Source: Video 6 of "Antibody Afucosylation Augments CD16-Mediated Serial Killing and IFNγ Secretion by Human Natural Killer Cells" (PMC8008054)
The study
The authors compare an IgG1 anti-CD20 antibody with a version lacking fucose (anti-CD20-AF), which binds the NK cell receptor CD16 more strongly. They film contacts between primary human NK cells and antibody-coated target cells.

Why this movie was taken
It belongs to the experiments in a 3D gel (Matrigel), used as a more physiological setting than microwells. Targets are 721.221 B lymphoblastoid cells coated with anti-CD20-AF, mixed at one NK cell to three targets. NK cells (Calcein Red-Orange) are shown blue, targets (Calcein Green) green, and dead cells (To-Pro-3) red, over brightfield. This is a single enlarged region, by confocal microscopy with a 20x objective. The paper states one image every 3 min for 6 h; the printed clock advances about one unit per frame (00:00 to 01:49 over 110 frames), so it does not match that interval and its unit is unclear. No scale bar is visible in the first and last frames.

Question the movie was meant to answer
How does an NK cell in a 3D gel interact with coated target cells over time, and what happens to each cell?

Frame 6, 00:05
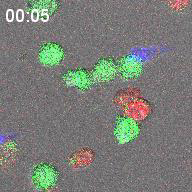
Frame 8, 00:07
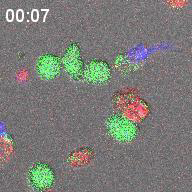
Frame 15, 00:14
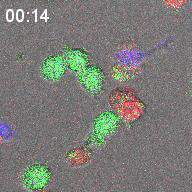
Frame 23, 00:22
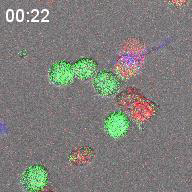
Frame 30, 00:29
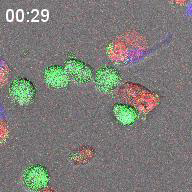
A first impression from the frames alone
Hits by one NK cell are spaced by about 14 or more frames even when a coated target is already in contact, and the later losses are slower. Seen: calcein loss begins in the five victims at about frames 7, 35, 49, 74-75 and 92. Hits 1 and 2 come within a few frames of contact and calcein falls almost at once. Hit 3 comes about 13 frames after close contact and hit 5 more than 20 frames after the NK cell moved between the last pair. In hits 3 and 5 calcein drains over several frames. Twice (frames 34-36 and 68-76) the NK cell sits between two live targets, hits one first, and the other lasts about 14-17 frames longer. Inference: time since the last hit may matter more than time in contact, as if granules or signalling must recover (a refractory period). The slow leak in hits 3 and 5 would fit a smaller perforin dose. Counter-evidence: the second NK cell hits two targets within about 2-3 frames, so the limit is not universal. Only five events are available.

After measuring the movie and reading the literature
Spaced kills by one killer cell: no refractory rule
One natural killer cell really did kill five neighbours 13 or more frames (about 40 minutes) apart, but in three other movies of the same paper single killer cells struck again after 3 to 9 frames, so a general recovery time between kills is not supported.

First, what was not tested: no granule, CD16, calcium or caspase signal exists in these movies, contacts were dated by eye, and the evidence is one NK cell with five victims. Any statement about cause is inference.

The movie shows one NK cell in Matrigel killing five antibody-coated B cells. I tracked each victim's calcein. Loss starts at frames 7, 35, 48, 74 and 92, so the four gaps are 28, 13, 26 and 18 frames. Figure 3B prints times for this very cell that make a frame 3 min; the shortest gap is about 40 min.

Loss is abrupt in the first victim and quick in the fourth, but takes about 13 frames in the third and fifth; the second drops at once and then tails. The reader is right about hits 3 and 5, which also follow longer contact, but wrong that later losses are slower as a trend. The fifth victim's signal was flat for 13 frames before its loss, so bleaching is not the reason.

A recovery period would require that NK cells do not strike again early. I measured three other 3D movies, one NK cell each. Five of six gaps are below 10 frames: 3 and 4 in Video 9, 3 in Video 8, 7 and 6 in Video 7; one is 14. The blue track shows the same NK cell moving between these victims. A slow leak does not reliably follow a recent hit either: two of four such victims lost calcein quickly. These clips were picked by the authors, so they disprove a general minimum without telling how common quick repeats are.

Ordinary handling fits the spacing: the paper's donor medians are about 25 min to a first kill and 40 min for a second contact, with wide spread. Against this reading, both targets touched at about the time of the previous hit waited long in this cell, and its gaps are somewhat more regular than chance (p 0.04 to 0.06, threshold chosen afterwards). A brief weakening in this cell is not excluded.

The source prints the long third and fifth contacts and its Discussion raises slower second kills with a possible change of mechanism. Nearest known work reports one-at-a-time killing with loss of perforin (PMC1828617) and reduced perforin after repeated CD16 stimulation (PMC6122987). What remains new is a set of timings for one cell.

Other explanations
1) Weaker signalling or less perforin after a recent hit (about 18%). For: repeated CD16 stimulation lowers secreted perforin through CD16 shedding (PMC6122987); T3 and T5 here, and Video 8 T3 and Video 9 C, leak gradually after a recent hit. Against: Video 7 T3 falls within about one frame (width 0.7) 3-6 frames after the previous loss, and Video 9 D in 4 frames, 3-4 frames after the previous one. Slow loss after a short gap is thus 2 of 4 (Video 8 T3 fit is poor, 13 +- 14). No granule, CD16 or calcium marker.
2) Switch to death-receptor killing in later kills (about 5%). For: raised in the source Discussion. Against: T4 is fast after slow T3. Untested, no caspase marker.
3) Image effects as the whole cause (about 5%). NK blue overlaps T3 and T5, the overlay is noisy and clipped, cells change focus. Bleaching is excluded by the flat T5 plateau.
4) Target differences in antibody load or sensitivity (about 2% as sole cause): cannot be tested.

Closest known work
Nearest opened: PMC1828617 (passages read): human NK cells on 221 targets; one NK cell may touch two or more targets but was only seen to kill them one after another, with loss of perforin and granzyme B. Same: sequential hits despite several contacts. Differs: no refractory time in the passages read.
PMC6122987 (passages read): repeated CD16 stimulation lowers perforin secretion, prevented by non-cleavable CD16. Same idea of weaker later hits; differs in 1-h steps on coated surfaces.
PMC10533871 (passages read): fast, slow and intermediate kills by gamma-delta T cells; other cell type.
PMC7386628 (opening only): models T cell killing as Poisson or multiple hitting.
The death-receptor-switch study was seen only as a citation.
Left as new: only per-victim hit times and fall rates for this one cell.

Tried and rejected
Universal minimum interval: rejected, 5 of 6 gaps in Videos 7-9 are shorter. Steady slowing with kill number: rejected, T4 is faster than T2 and T3. 'Recent hit means slow leak': mixed, 2 of 4. Several NK cells causing the quick hits: the blue track follows one cell in Videos 7-9, though a second NK cell sits near other targets in Video 8 (that victim was left out) and one lies away from the targets in Video 9. Bleaching: rejected. Spliced or repeated frames: no sign, frame difference 16.5-21.4. Unstable fits not relied on: Video 7 T2, Video 9 A. Not run: contact-to-hit measured blind over many cells, Videos 5 and 12, IgG1 comparison; granule, CD16 and calcium imaging are not in these files.

